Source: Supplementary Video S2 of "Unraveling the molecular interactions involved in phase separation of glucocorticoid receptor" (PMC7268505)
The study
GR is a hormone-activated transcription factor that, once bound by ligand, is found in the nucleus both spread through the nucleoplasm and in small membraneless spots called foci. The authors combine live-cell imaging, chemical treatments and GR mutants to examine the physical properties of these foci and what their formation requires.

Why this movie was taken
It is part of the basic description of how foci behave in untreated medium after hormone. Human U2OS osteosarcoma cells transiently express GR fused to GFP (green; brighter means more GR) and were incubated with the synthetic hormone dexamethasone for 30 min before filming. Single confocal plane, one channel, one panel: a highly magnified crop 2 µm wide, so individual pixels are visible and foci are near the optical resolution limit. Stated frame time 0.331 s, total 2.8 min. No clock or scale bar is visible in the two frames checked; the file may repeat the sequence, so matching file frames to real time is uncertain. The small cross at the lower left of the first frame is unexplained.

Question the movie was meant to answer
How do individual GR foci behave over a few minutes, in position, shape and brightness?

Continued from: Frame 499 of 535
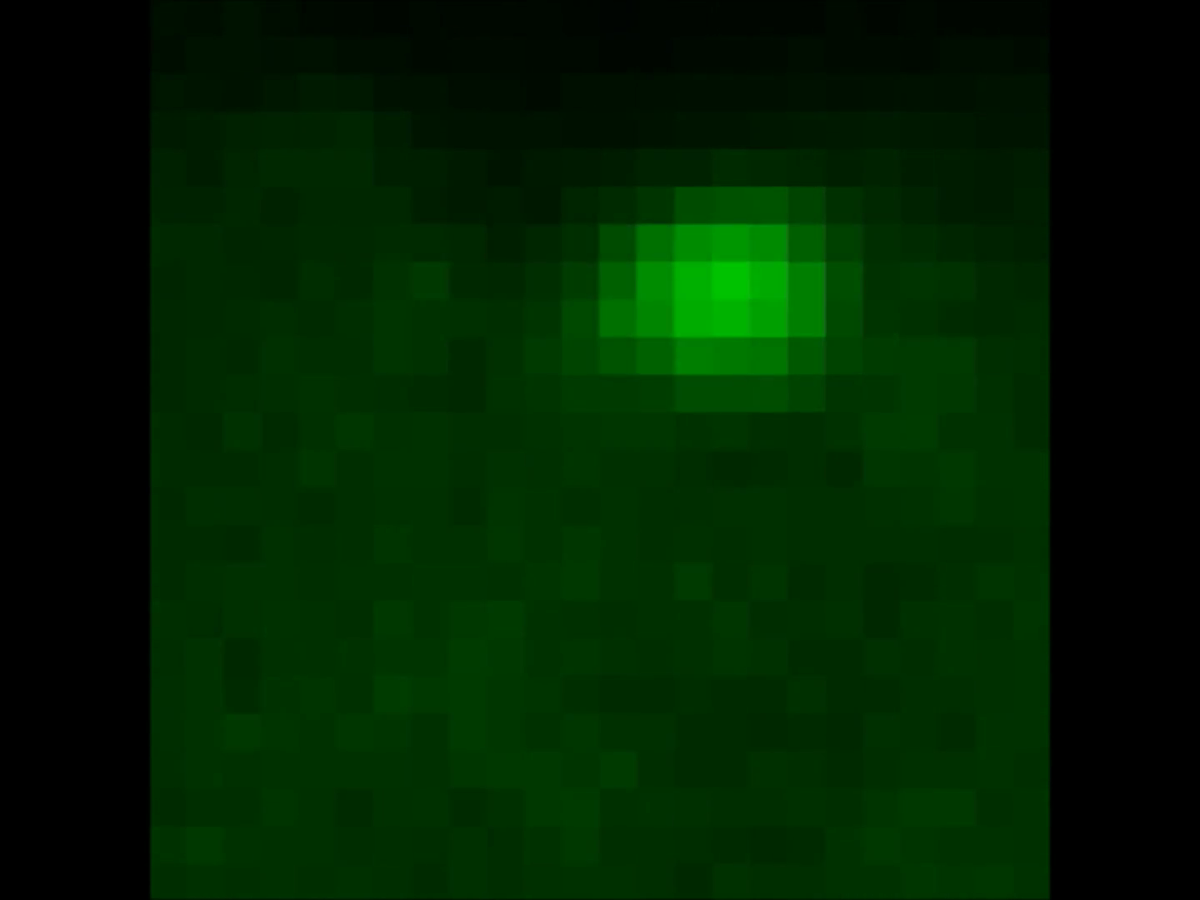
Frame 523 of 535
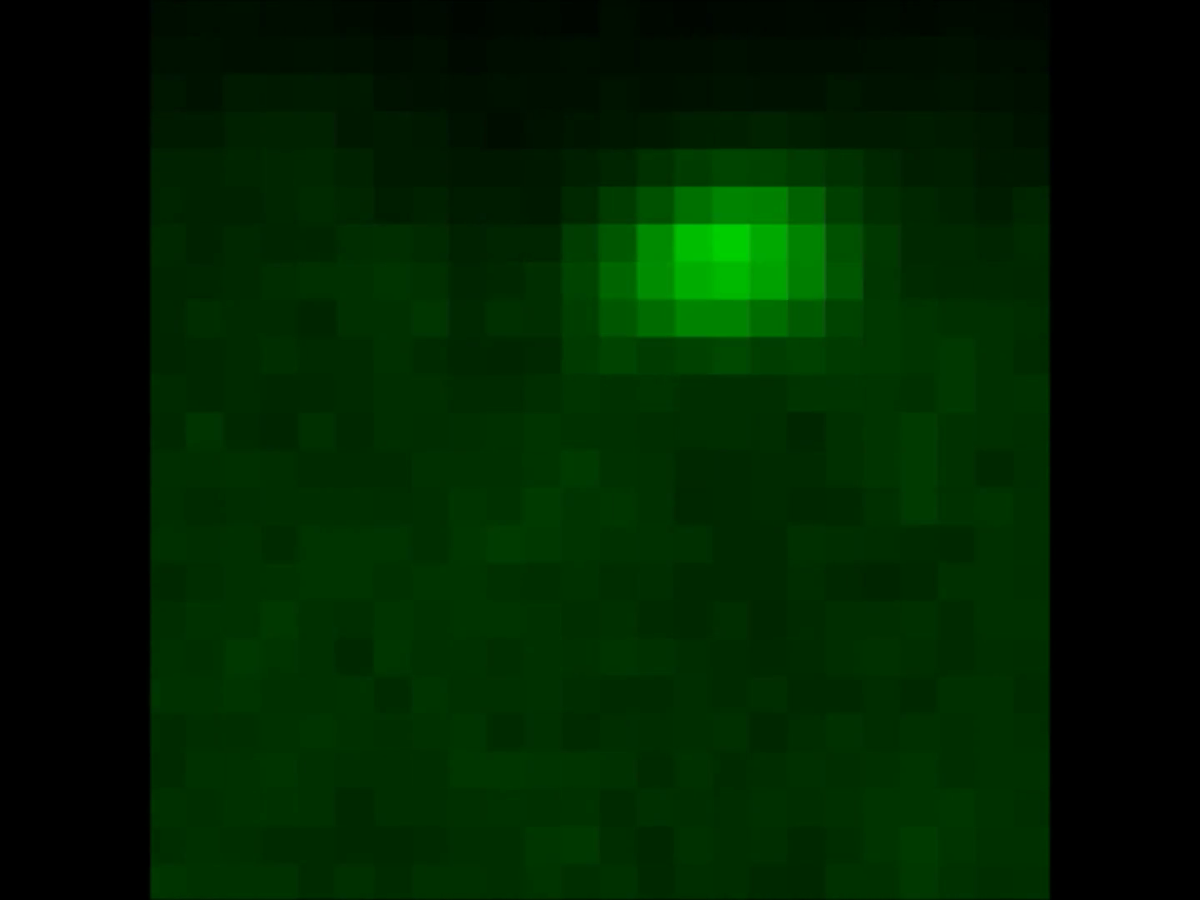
The fused GR body keeps jiggling as one assembly, this time mainly toward the receptor-poor edge, and it becomes more elongated. It first slips slightly away, by about 0.02–0.03 µm, then reverses and ends roughly 0.07–0.09 µm nearer the edge than it began, with most of the travel late. Its sideways drift has essentially stopped. On the body's far flank the edge shifts with it during the late travel, while on the notch side it barely moves, so local deformation of the nucleoplasm or chromatin probably mixes with some shared motion.

The body stretches along the edge from about 1.35 to 1.45 times as long as wide, mostly by narrowing across that axis while its length stays near 0.4 µm. This is well beyond the shape of the strong focus before the meeting in most frames, and it runs against a liquid drop that has simply relaxed and stayed round. Squeezing by moving chromatin, or two parts that never fully mixed, could explain it; a small change in focal depth may contribute. No second peak or gap appears, so the partners are not separating. The peak ends slightly brighter, but within its usual flicker, so net receptor gain is not shown.

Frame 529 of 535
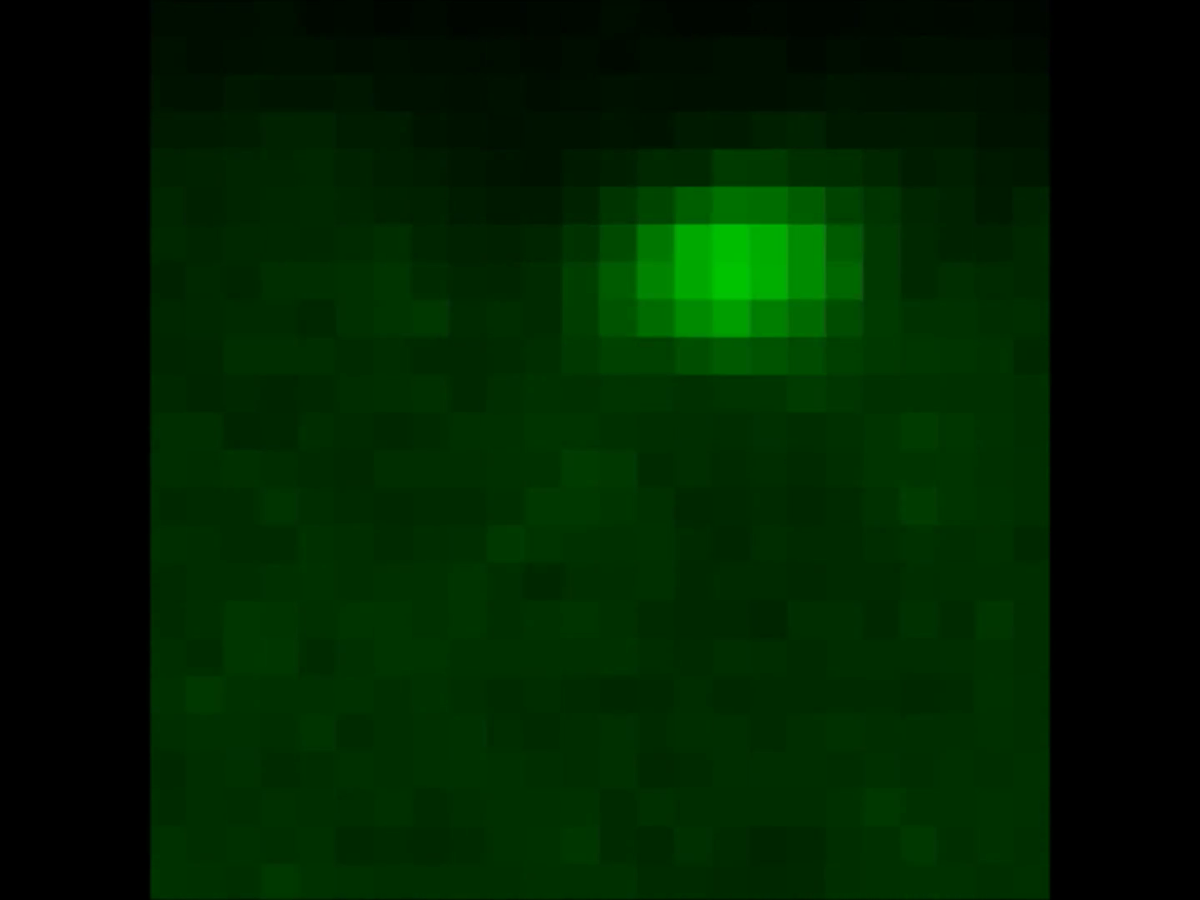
The fused GR body has begun to slip back from the receptor-poor edge, so its last advance looks like one swing of a confined jiggle rather than directed travel. It moves by about a quarter of a pixel, roughly 0.02 µm, away from the edge and by a similar amount sideways, away from the receptor-poor notch. The signal falls on the flanks facing the edge and notch while it rises on the opposite ones, which marks a small displacement rather than receptor loss. Chromatin motion or caging by crowded nucleoplasm could both produce this, though the shift is close to the measurement limit. It appears in two steps separated by nearly identical frames, so the pauses probably come from repeated or blended frames.

The body stays elongated along the edge, about 1.45 times as long as wide, with no second peak and no new lobe, so this swing neither relaxes its stretched shape nor pulls it apart. Its peak dims slightly, within the usual flicker, so net receptor loss is not evident and any exchange with the dispersed pool remains unresolved.

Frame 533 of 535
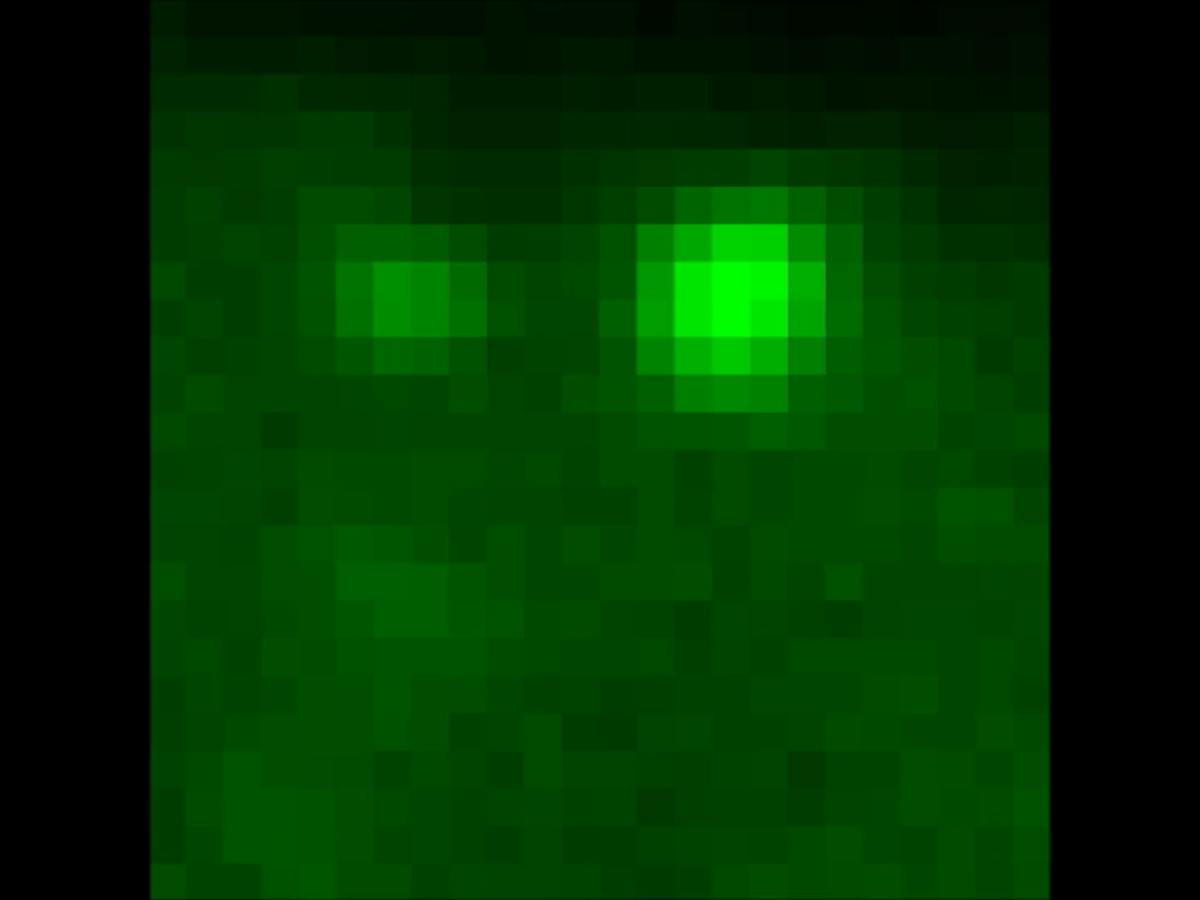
The fused GR body has not split. The movie has returned to its opening moment, before the two foci met: the image is almost identical to the first one. Up to the last step the body stays a single assembly, still elongated along the receptor-poor edge, with only slight flicker. Then two foci about 0.7 µm apart appear at once, with the faint enrichment back beneath the weaker one and the whole nucleoplasm brighter. Real fission would need a neck or a moving lobe, and would not brighten distant dispersed receptor at the same instant.

This puts the start and end side by side: by the end, GR-GFP signal is lower in the dispersed pool by roughly a third and in the focus peak by at least a quarter, since the display clips the brightest early pixels. Photobleaching is the likeliest cause; another movie of this study, filmed the same way, fades similarly across the whole nucleoplasm. The total signal of the merged body has fallen from that of the two foci by nearly the same fraction as the pool. This argues against large selective receptor loss and would fit exchange with the pool, without proving it. Apparent coalescence, with no visible separation afterward, remains the main result.

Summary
Dexamethasone-bound GR occupies both a dispersed nucleoplasmic pool and small membraneless foci, between which receptor is thought to exchange. Times treat the first 41 file frames as one held image and the next 491 as 2.8 min; many file frames are repeats, so times are approximate.

At the start, a strong focus 0.3–0.4 µm across lies roughly 0.7 µm from a weaker one. For about 40 s both jiggle by up to about 0.1 µm, partly together and partly independently, as expected in crowded or chromatin-linked surroundings. At about 42–46 s the weak focus moves about 0.2 µm to its neighbour within a few seconds and their signals join. The side lobe is absorbed slowly and unevenly, and the body is nearly round by about 100–105 s. It then stays single while jiggling, but becomes elongated along the receptor-poor edge again, reaching about 1.45 times as long as wide by the end.

GR-GFP signal falls by over a third in both foci and pool, probably mainly through photobleaching. The two foci seen at the end are the movie restarting, not fission.

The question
The movie answers the question partly. Position: foci move irregularly within a small space, and can approach a neighbour (frames 42–175). Shape: the strong focus alone is mostly near-round, with brief stretching (about 82–93). The joined pair passes from lobed (175) through tapered (259) to near-round (337–355), then back to elongated (499–532). Joining with liquid-like relaxation is the simplest reading of the first part, but the later elongation means complete, droplet-like fusion is not shown. Brightness: measured against the fading pool, the merged body holds about the sum of the two foci, and only in the last 20 s or so falls about a tenth below it, so receptor was pooled with no large selective gain or loss. A single plane near the resolution limit cannot exclude overlap at slightly different depths, and one pair in one cell cannot show how common merging is. Merging of condensates has also been reported for the related progesterone receptor (PMC9351496).

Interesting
1. The joined foci take about 55 s to come near to round, and do not stay so. Purified micrometre-scale droplets fuse in tens of milliseconds to about 2 s (PMC8514506). The interior may be viscous, or chromatin may hold or squeeze the parts; simulations suggest that chromatin hinders nucleolar coalescence (PMC8613291). Confidence is moderate for slowness and late elongation, low for cause. Fast 3D super-resolution imaging of many events would test this.

2. The foci move partly together and partly independently, and the merged body still jiggles. They may be tied to different chromatin segments, or caged by nucleoplasm. Confidence is moderate for independent motion and low for tethering. Tracking foci beside labelled chromatin loci, and with DNA-binding-deficient GR, would separate these.

3. Faint receptor enrichments come and go without becoming clear foci; one, about 0.75 µm from the merged body near the weak focus's first site, recurs from about frame 333 on and shifts sideways with the body. They could be small GR clusters or foci mostly out of plane. Confidence is low. Single-molecule tracking or light-sheet volumes, with unfused GFP as control, would tell them apart.

